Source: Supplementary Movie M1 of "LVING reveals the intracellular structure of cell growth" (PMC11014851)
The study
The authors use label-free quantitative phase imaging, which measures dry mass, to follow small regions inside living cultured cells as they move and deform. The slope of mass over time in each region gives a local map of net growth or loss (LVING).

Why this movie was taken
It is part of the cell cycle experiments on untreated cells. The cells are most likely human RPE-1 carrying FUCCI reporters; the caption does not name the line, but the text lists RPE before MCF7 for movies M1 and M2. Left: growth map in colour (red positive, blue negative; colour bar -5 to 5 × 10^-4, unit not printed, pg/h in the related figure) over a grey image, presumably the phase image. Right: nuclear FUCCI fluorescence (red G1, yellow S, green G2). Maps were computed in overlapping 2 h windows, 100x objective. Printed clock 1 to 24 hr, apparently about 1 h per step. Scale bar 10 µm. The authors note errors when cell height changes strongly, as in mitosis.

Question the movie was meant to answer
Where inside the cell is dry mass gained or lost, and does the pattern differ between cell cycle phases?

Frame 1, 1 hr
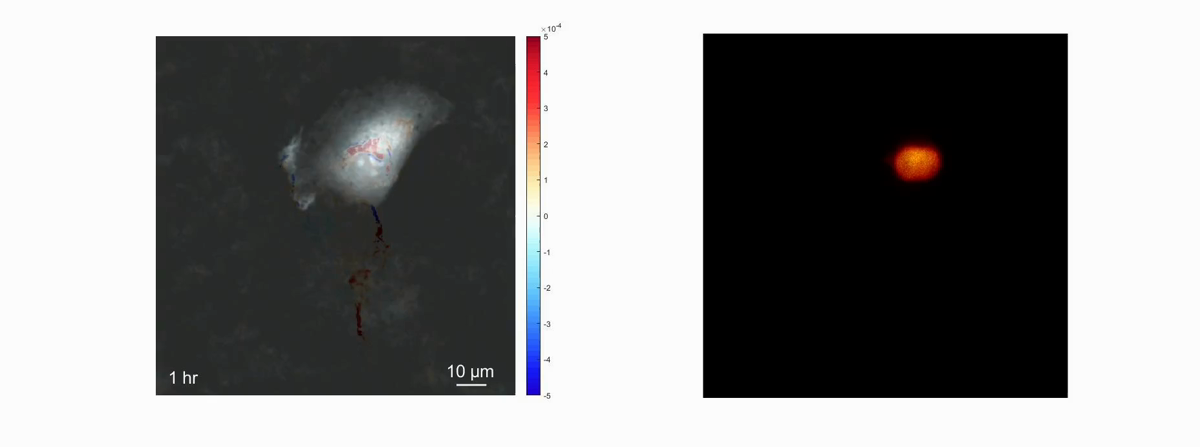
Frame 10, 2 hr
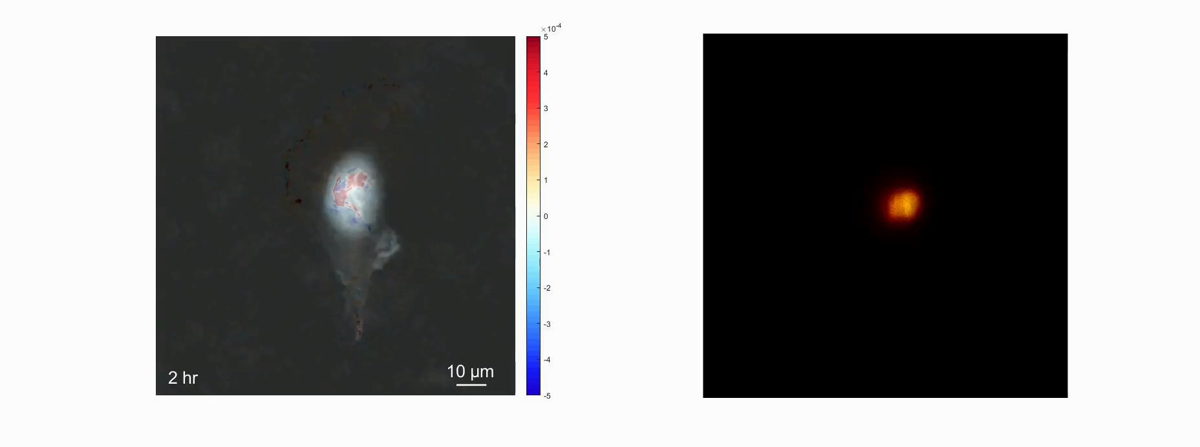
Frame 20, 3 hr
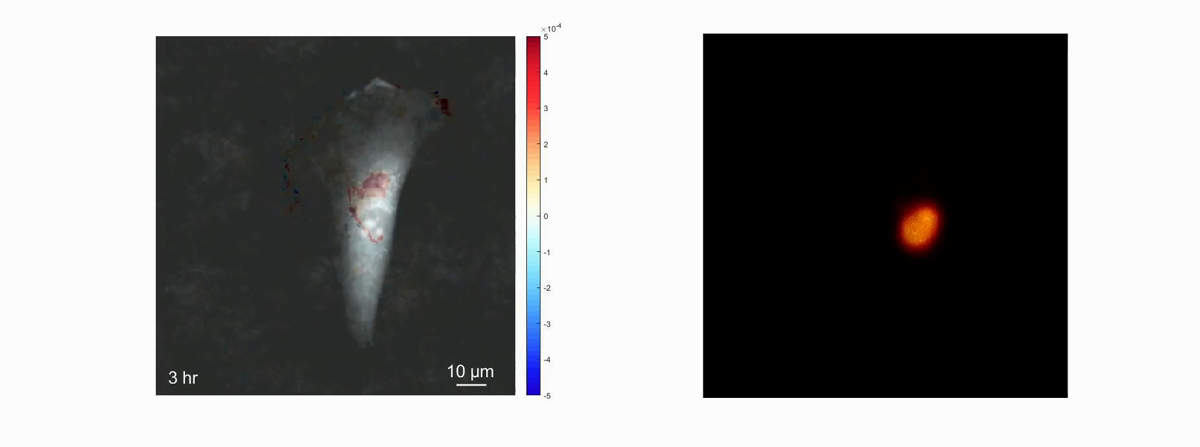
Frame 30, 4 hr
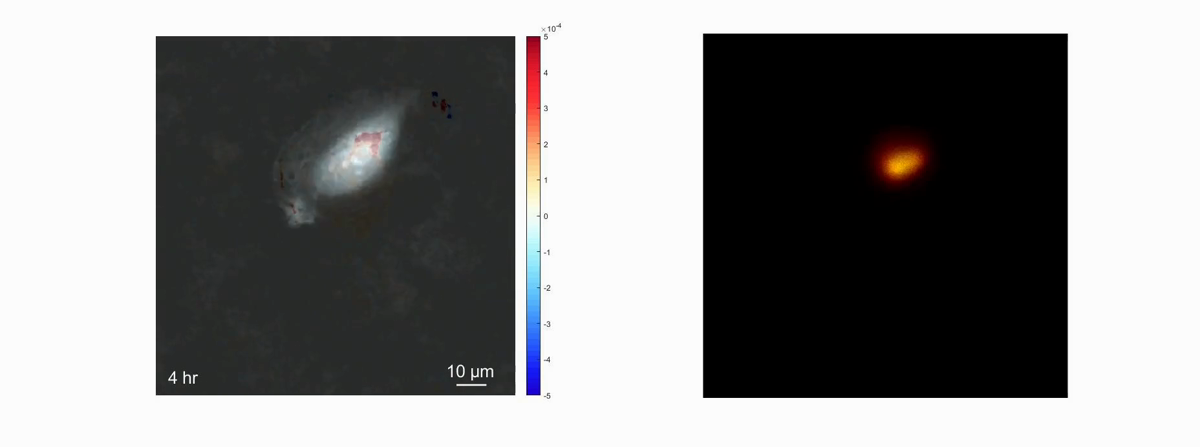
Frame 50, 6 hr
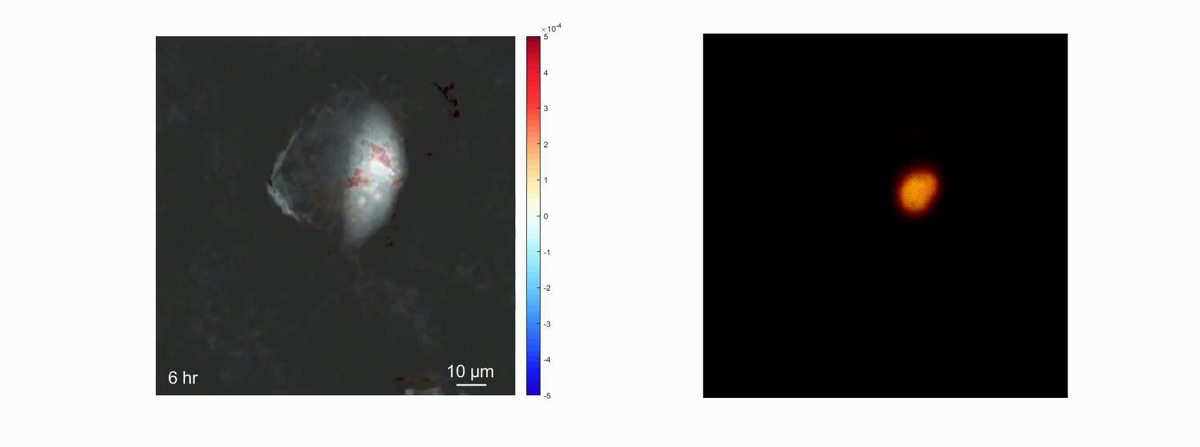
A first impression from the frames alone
The cell seems to shuttle among a few fixed corner sites instead of probing random directions. Seen: assuming the close-up crop is fixed, separate protrusions end at nearly the same ground. The downward tip at 2, 8, 9 and 12 hr falls within about 6 µm by eye. A dense side knob recurs beside that process at 2 and 8 hr, with a fainter one at 12 hr. A dense knob at upper left matches at 1 and 4 hr, and the upper-right ruffled protrusion matches at 5 and 7 hr, after withdrawal at 6 hr. Between visits the sites look empty or hold only a faint veil. Inference: residual adhesions, retraction fibres or deposited matrix may anchor and recall fronts, which goes beyond general reoccupation of vacated ground. Known: cells can leave adhesion remnants and matrix on the substrate. Alternatives are a geometric limit on how far one cell can stretch, or a substrate irregularity.

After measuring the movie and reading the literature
One cell arm returns to one spot
In one filmed human cell, a long arm was out on three occasions in 15 hours, separated by two full withdrawals, and each time ended within about 7 micrometres of the same ground, while the protrusions at two other supposed sites landed over much wider areas.

The claim that survives is small: in one cell, one arm was found on three separate occasions, after two full withdrawals, ending within about 7 µm of the same ground. Why is untested, and three visits cannot give a visit-level p below 1/6.

The retinal pigment epithelial cell changes shape for about 15 hours without travelling far, alternating between lying across the upper part of the field and stretching a long arm downward. The movie holds only 24 hourly images. The downward tip at 2, 3, 8, 9, 10, 12 and 15 hours falls within 8.4 µm, while the body scatters about 10 µm and arm length runs from 44 to 63 µm. At 4-7 and 11 hours the ground is at background level. Arms moved onto other hours' bodies scatter 12.5 µm, p=0.0003, but neighbouring hours are linked. A knob beside the arm recurs within about 1 µm at 2 and 8 hours. Against: 13 and 14 hours had to be left out because a neighbour touches the tip, and at 13 hours the outline runs past the site; a short stub at 6 hours ended elsewhere. The two upper 'corners' spread over as much as 36 and 22 µm. 'A few fixed corner sites' is therefore too strong.

Part of the cause is probably geometry. When stretched, the cell spans 92 to 96 µm at six hours, as if at its limit. That is not everything: the upper end swings sideways with SD 17 µm while the lower tip holds to 2 µm, and at 2 hours the same ground was reached with the cell only 69 µm long. A sideways guide seems likely: a polarity axis, invisible matrix or adhesion remnants, or a patch in the dish. No clear retraction fibre is seen between visits, though the same test finds one at 15 hours. Coloured streaks on empty ground come before visits and fit forward-looking analysis windows.

The source paper does not discuss protrusions. Cells confined to visited ground by their own footprints are published, with RPE1 among the cells tested and a mild effect; respreading along retraction fibres after division and seesaw arms with cell elasticity are also known. None of the other three movies gives a clear second case. I judge this a single-cell example of a known kind. The authors' one-minute images could show whether arms follow the same track, stop at the same span, or both.

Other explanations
1. Stretch limit plus remembered polarity axis, no ground cue: about 25%. For: constant 94 µm span. Against: 2 h at 69 µm; sideways precision of the lower tip.
2. Footprint, adhesion remnants or thin fibres as sole cause (the reader's view): about 20%. For: sideways precision, fronts narrowing to a point, knob recurring. Against: nothing visible at or along the site between visits; the two upper sites are not fixed; no re-extension of the retracted lower arm in M4.
3. Pre-existing adhesive patch or dish irregularity: about 15%. For: at 22 h the neighbour also points to about (200,292), by eye. Against: nothing at the site in phase between visits. At 24 h the neighbouring cells' tip is elsewhere (about 245,250). The first visit is already under way in the opening hours, so this cannot be separated from rival 2.
4. Chance: three visits only, visit-level p cannot be below 1/6; about 15%.
5. Crop, drift or mask artefact: about 5%.
6. Choosing matches among many endpoints: explains most of the upper-site claim.
Rivals overlap (the best account contains parts of 1-3), so figures do not add to 100%.

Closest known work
Nearest, opened: PMC8257581, Cell migration guided by long-lived spatial memory. MDCK, Caco2 and RPE1 on patterned surfaces are restricted to visited ground; fibronectin and laminin deposits shown for MDCK-conditioned lines; RPE1 oscillates in a subset, amplitude not growing, effect milder. Same: RPE1, return to visited ground, bounded excursion. Left as new: a single arm, not the whole cell, ending near one spot on an open dish, in one cell with three visits and no tested cause.
Opened: PMC7614879: daughters respread along retraction fibres into the mother's footprint. Differs: mitotic exit, not interphase.
Opened: PMC12757058: competing arms show seesaw oscillations with cell elasticity. Differs: hexagonal networks, endothelial cells and macrophages.
Not opened, openings only: PMC4167701, lamellipodial advance-retraction cycles mature filopodia adhesions; PMC10431708, fibroblast membrane tracks as spatial memory for cancer cells; PMC9786993, retraction fibres and migrasomes left behind migrating cells.

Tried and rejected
Retraction fibre between visits: none clear; marginal at 6 h and 1 h; the same test finds the 15 h fibre. Residue at the tip site: background level between visits. Upper sites as fixed points: rejected. Coloured streaks as deposits: rejected, they precede visits. Uniform-direction null, p about 1e-5: discounted, cells keep a polarity axis and it used four 'visits'. Four-visit permutation: discounted, 12 and 15 h are one visit. Constant arm length measured from the body: rejected (9.5 µm predicted scatter, 3.4 observed); constant tip-to-tip span survives as part cause. Literature searches (titles and abstracts of open papers only) found no direct report. Not run: a simulated reversing cell, tip tracking at 1 min, and live adhesion or matrix imaging; the last two need data not in the movie.

